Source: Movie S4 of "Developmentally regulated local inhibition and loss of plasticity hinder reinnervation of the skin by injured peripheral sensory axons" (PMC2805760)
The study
The authors cut the peripheral axon branches of trigeminal sensory neurons in the skin of the head of live zebrafish embryos and larvae with a femtosecond laser, and film what the axons do afterwards, at different developmental stages and under different treatments.

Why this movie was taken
It belongs to a set comparing axotomy at 30, 54 and 78 hours post-fertilization (hpf); by file order this is most likely the 78 hpf example, with no other treatment. Trigeminal sensory neurons express GFP, shown in white; the axon endings lie between the two epithelial layers of the skin. Single panel, confocal projections. The yellow arrow in the first frame probably marks the site of axotomy. The paper says axons were imaged for about 12 h after axotomy; frame interval, clock and scale are not given for this file.

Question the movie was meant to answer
After a peripheral axon branch is cut at this stage, what happens to the severed part and to the remaining axon, and where does any new growth go relative to the skin area the cut branch used to occupy?

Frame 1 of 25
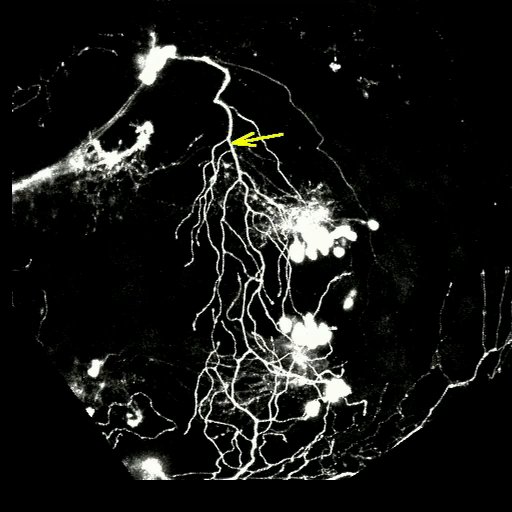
Trigeminal sensory neurons detect touch and noxious stimuli on the head. Each sends a central axon into the hindbrain and a peripheral axon into the skin, where it branches into free endings between the two epithelial layers. GFP fills these cells, so it reports where axons run and whether they are intact. Here a trunk leaves a bright cluster, probably the trigeminal ganglion, and divides into a large arbor. A second arbor enters from the opposite side, perhaps from the other ganglion, and their branches approach or intermingle. In younger embryos, repulsion between arbors is known to divide the skin into territories. The other bright cell clusters are probably deeper labelled neurons flattened into the projection.

The cut probably falls on the main trunk at the arrow, separating most of the arbor from its cell body while sparing a side branch and a finer, longer axon that leave closer to the ganglion. The experiment asks whether the isolated part degenerates, and whether the stump, spared branches or neighbours grow into the vacated skin or avoid it.

For now the arbor looks healthy: its branches are continuous and evenly filled, without fragmentation, and no gap is evident at the arrow. The frame is therefore either before the cut or so soon after it that degeneration has not begun.

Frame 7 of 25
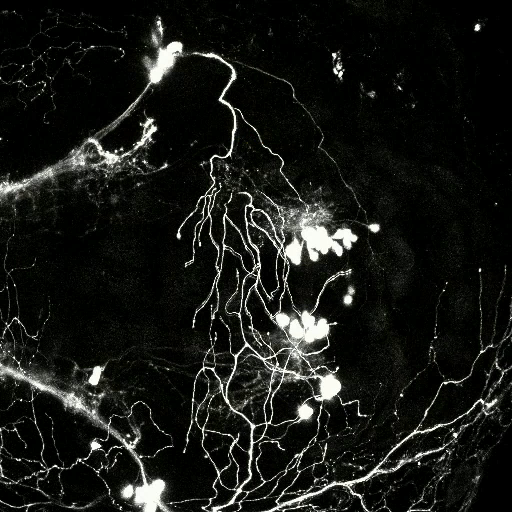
The cut has now separated the trunk from much of its arbor. Just beyond the arrow, the main trunk is missing down to its former fork, leaving faint specks and loose branch ends across the gap. The missing stretch is longer than a point cut. Local breakdown or recoil could explain this, but severed zebrafish trigeminal axons are reported to lack acute dying back (PMC3780720), so the laser may simply have destroyed a longer piece.

One correction: the cut spared more than I suggested. The trunk still turns into the side branch leaving right at the arrow, so that branch keeps its link to the cell body, while the next branch along has lost its base.

The severed branches beyond the gap remain bright and continuous. Detached axons are known to pass through a lag, living on their own reserves before Wallerian fragmentation, and these are probably in it; some may also belong to the opposing arbor. How long they have waited is unknown, because the opening image is a still held for six frames and this is the first new view after it. No sprout crosses the gap yet. The extra axons at the margins mostly reflect a changed field, not growth.

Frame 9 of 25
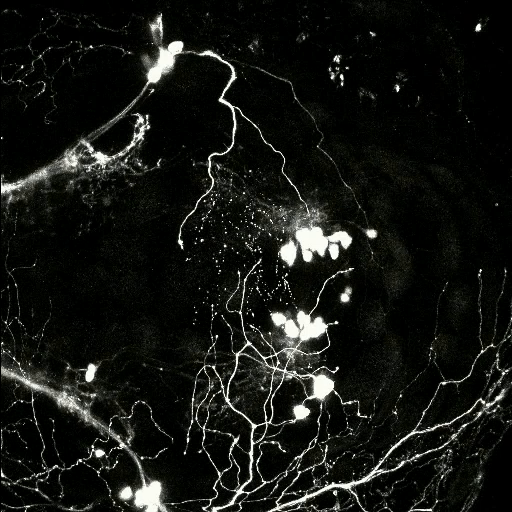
The severed arbor has left its lag and undergone Wallerian fragmentation. Its branches first broke into rows of beads, still tracing their former paths, then into scattered, sparser debris, so clearance has probably begun. Long branches broke up almost together, which suggests a shared internal program more than slow spread from the cut. In other axons, loss of the survival factor NMNAT2 activates SARM1, which depletes NAD; calcium-activated proteases then dismantle the cytoskeleton. In zebrafish skin, epithelial cells are known to engulf such debris.

Degeneration also reveals ownership. The opposing arbor stays intact right beside the fragments, so the interlaced branches came from both arbors and the breakdown is confined to detached axons. On the injured side, the trunk, the two branches leaving nearer the ganglion and one twig past the arrow persist. I overstated the spared part: neighbouring twigs in that cluster fragmented.

The skin between is now largely vacated, but neither the survivors nor the opposing tips have clearly advanced into it.

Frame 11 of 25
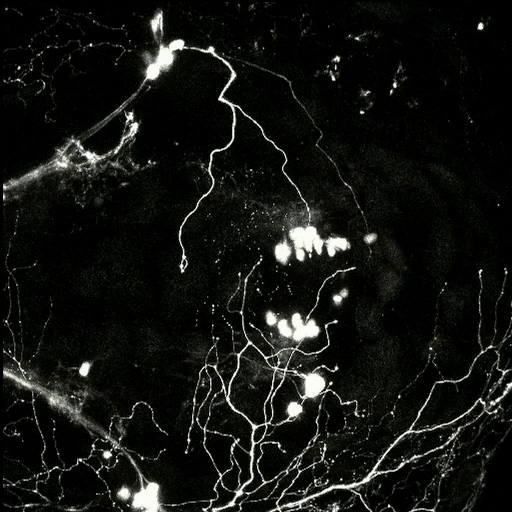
The injured side has begun to grow while its detached arbor is cleared. The surviving twig beyond the arrow lengthens steadily, and its rounded end opens into a small loop, probably a growth cone splitting or spreading filopodia. So the remaining axon can still extend, although one advancing tip cannot separate an injury response from ordinary growth. The twig advances along the edge of the vacated skin and has not turned into it.

The axon fragments thin out progressively, and only short rows of beads still mark the old paths. Intact axons dim far less, so bleaching is not the main cause. Skin cells are probably engulfing the debris and quenching or digesting its GFP, as keratinocytes do in larval zebrafish skin (PMC10110399), although no engulfing cell is labelled here.

The opposing arbor does not simply hold. The longest tip beside the emptying area barely moves, but two finer endings nearby break into beads over their outermost stretch while their bases stay whole. These axons were not cut, so this looks like local pruning or retraction that leaves remnants behind. Losing the neighbouring axons has therefore not yet drawn the opposing endings in, perhaps because they have lost growth capacity with age or because local cues restrain them.

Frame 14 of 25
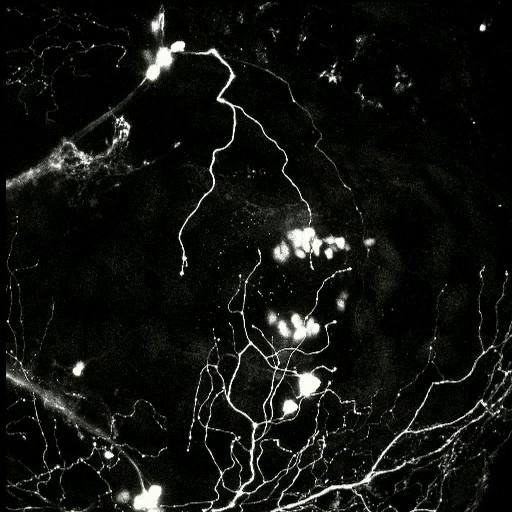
A second spared branch of the injured neuron is now growing. It runs beneath the upper cell cluster, and its tip emerges progressively on the far side, heading toward the opposing arbor and along skin still dotted with axon debris. Because the tip moves ahead stepwise, this is probably real extension and not just uncovering by the dimming cells. Meanwhile, the first twig has stalled: its terminal loop has narrowed toward a small bulb with little net advance, as growth cones do when they pause.

The opposing arbor is remodelling in both directions. Its longest tip beside the debris turns and creeps forward slightly. The two finer endings that had beaded now end farther back, as their detached beads disappear. The other tips largely stay put.

Growth is therefore modest on both sides, and the vacated skin remains mostly empty. Debris continues to thin, though a patch between the two cell clusters lingers. Repulsion, residual debris or declining growth capacity could each explain this restraint.

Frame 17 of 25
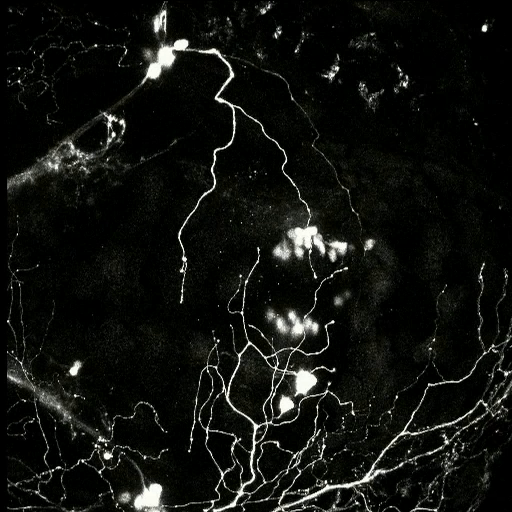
The injured neuron is still extending its surviving branches, but each one advances intermittently. The stalled twig beyond the arrow has resumed growth. It barely moves at first, then pushes a thin, nearly straight process past its terminal bulb at increasing speed, so its earlier stop was a pause, not lasting arrest. The branch beneath the upper cell cluster does the reverse, advancing early and then slowing. This staggered timing suggests local control at each tip, probably through its cytoskeleton and contacts with skin cells, more than one neuron-wide signal.

The slowing tip now lies close to the opposing endings without touching them, so contact repulsion is not shown. Those endings make no clear net advance, and the two shortened ones beside the vacated skin do not regrow.

The lingering debris between the cell clusters has nearly gone, yet the opposing tips still do not fill that skin. Residual debris is therefore a weaker explanation for their restraint, while local inhibitory cues or limited growth capacity remain possible. The cut trunk has regrown no replacement arbor.

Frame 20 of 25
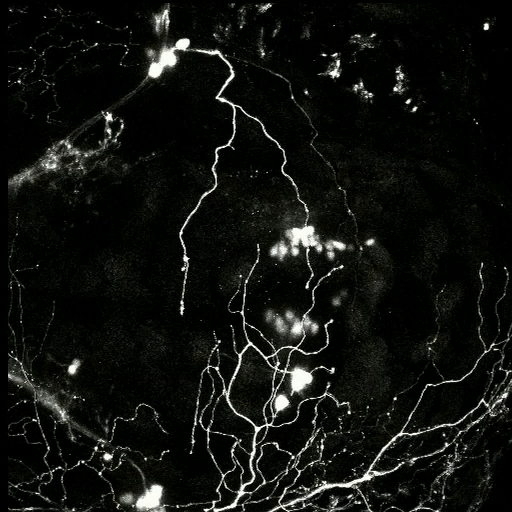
The injured neuron begins new growth at the cut itself: a short, thin spur appears at the bend below the arrow, where the trunk was severed, faint at first and clear by the end. It starts only now, with most nearby debris gone. Whether it comes from the trunk stump or from the spared branch that leaves there cannot be told, since the two meet at this bend.

The advancing tip beneath the upper cell cluster changes course. It first stays as a bulb beside the opposing branch, then turns and sends a short process to the side away from the branch's end, leaving a visible kink. Growth cones usually turn by stabilizing actin and microtubules on one side and withdrawing support on the other. The cue could be repulsion from the neighbour, but no clear contact or retraction is seen, and the tip still runs close to the neighbour's shaft, so a chance turn on a skin cell is also possible.

The twig beyond the arrow pauses briefly, then extends a little farther along its straight path. In the opposing arbor, a fine inner ending creeps until it reaches another branch of its own arbor, in projection; the rest nearly hold. A beaded row of debris still lies between the two surviving branches, and the spur has not reached it, so most of the vacated skin stays empty.

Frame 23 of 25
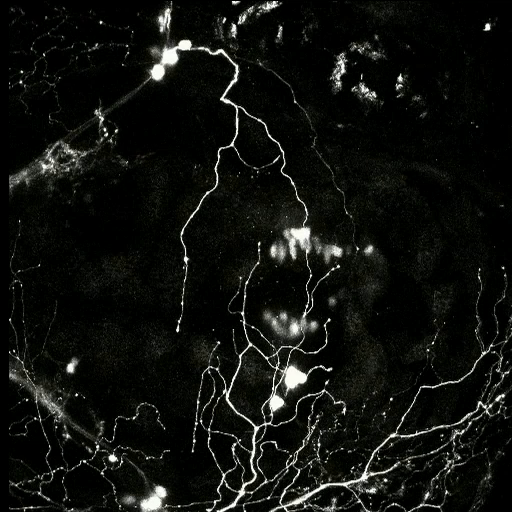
The injured neuron has turned the spur at the cut into a long collateral. The sprout sets off into the vacated skin, covers most of its length in the first step, then slows as it curves along the last row of debris toward the other spared branch, stopping just short of it. Growing a branch needs new actin protrusions invaded by microtubules, so this neuron can still rebuild from the cut region, not just lengthen existing tips, and some vacated skin can be entered. Injury may have triggered this, but ordinary branching is possible.

The tip beneath the upper cell cluster advances alongside the opposing branch and converges on its shaft without visible retraction. This weakens my suggestion that its turn reflected repulsion; it may even be following its neighbour, although true contact is unresolved. The twig beyond the arrow advances briefly, then pauses. All three tips jump in the same first step, during which deeper tissue also shifts more than usual, so that step probably spans more time and does not show a shared burst.

The opposing arbor changes unevenly. One of its shortened endings withdraws to a stub, while the fine inner ending crosses its own arbor's branch, in projection, and emerges beyond it. Neither event fills the skin, which remains mostly empty.

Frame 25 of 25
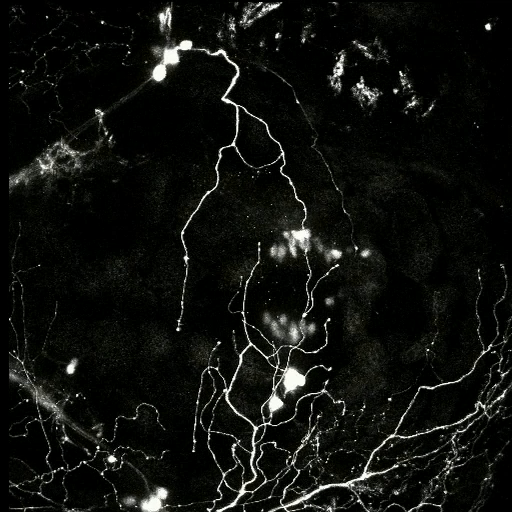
The new collateral reaches its sister branch and stops there, closing a loop between two spared axons. It crosses the last small gap early in this interval and stays in place without visibly retracting or emerging beyond the shaft. Contact between sensory axons often causes repulsion in younger embryos, so the repulsion may be weak here, but true contact is unresolved and the time too short to exclude later withdrawal.

Elsewhere growth has paused. The twig beyond the arrow gains no length, the tip beside the opposing branch makes no clear advance, and the opposing endings hold.

By the end, the cut trunk has not rebuilt its arbor, and most of the vacated skin stays empty although nearly all debris is gone. The neuron can lengthen and branch, so limited growth capacity or inhibitory cues in the skin probably restrain it; this movie alone cannot separate them.

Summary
Trigeminal sensory neurons supply head skin through branched peripheral axons that depend on their cell bodies for survival factors. Frames 1–6 repeat one still of the whole arbor, so the time-lapse itself is frames 7–25. If about 12 h fills these 19 frames, one step averages about 40 min, but the steps 10–11 and 20–21 look longer because the tissue shifts two to three times more than usual. In frame 7 the trunk was cut at the arrow, yet the detached branches still looked intact. One step later most were beaded, and by frame 9 (perhaps about 1.3 h after frame 7) they had broken into scattered fragments, while attached axons and the main opposing arbor survived, as expected for Wallerian degeneration. The delay from cut to frame 7 is unknown. Debris then thinned, probably through uptake by skin cells, and was largely gone by frames 17–20.

The injured side kept growing. The twig beyond the arrow lengthened with pauses from about frame 9, more than doubling by frame 21, and a second spared branch emerged past the upper cell cluster from about frame 12. A spur at the cut (frame 19) became a collateral that met the second branch in frame 24; it could be regrowth from the trunk stump or a sprout from the spared branch. The opposing arbor remodelled slightly: one tip crept into the vacated skin, two fine endings shortened, one to a stub by frame 21, and another crossed its own arbor's branch.

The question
The movie answers this partly. The severed part clearly degenerates and is cleared (frames 7–20). The remaining axon survives and grows, but without rebuilding its arbor. By frame 25 its two longest extensions run along opposite margins of the vacated skin. The collateral enters only the part nearest the cut, then curves sideways to the neighbouring branch. Opposing axons do not fill the space either, so most of it stays empty (frames 14–25). In the companion movies, probably earlier stages, a cut arbor in file 03 regrows promptly into its former skin, whereas in file 04 the stump curls near the cut and sends branches elsewhere; this fits increasing restraint with age, with one animal each. Other work on tail sensory axons cut at 78 hpf also found that they avoid denervated skin, and that axotomy raises tip activity above uncut axons (PMC3101194). Here, whether the skin repels axons, growth capacity has declined, or more time was needed cannot be decided without an uncut control, and injury-induced growth cannot be separated from ordinary growth.

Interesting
First, long detached branches fragment within about one step. This suggests a shared self-destruction program; I am fairly confident of the near-synchrony, less of the lag or mechanism. WldS is known to delay degeneration in these neurons (PMC3780720). Imaging every minute from the cut with a calcium or NAD sensor, and comparison with sarm1 mutants, would test it.

Second, the collateral closes a loop with its sister branch and shows no withdrawal, another tip runs alongside an opposing branch, and an opposing ending crosses its own sister. Repulsion may be weak at this age. The paths are clear, but contact, the collateral's origin and which branches belong to one neuron are not. Differently coloured single neurons, membrane markers and longer filming would help.

Third, tips pause and advance at different times within the same injured arbor, and uncut opposing endings shrink beside the vacated skin while another grows. Local control by the cytoskeleton or skin contacts is plausible; I am moderately sure of the asynchrony, except in the long step 20–21. Imaging actin and microtubules alongside labelled skin cells, with uncut controls, could identify what starts, stops and withdraws each tip.

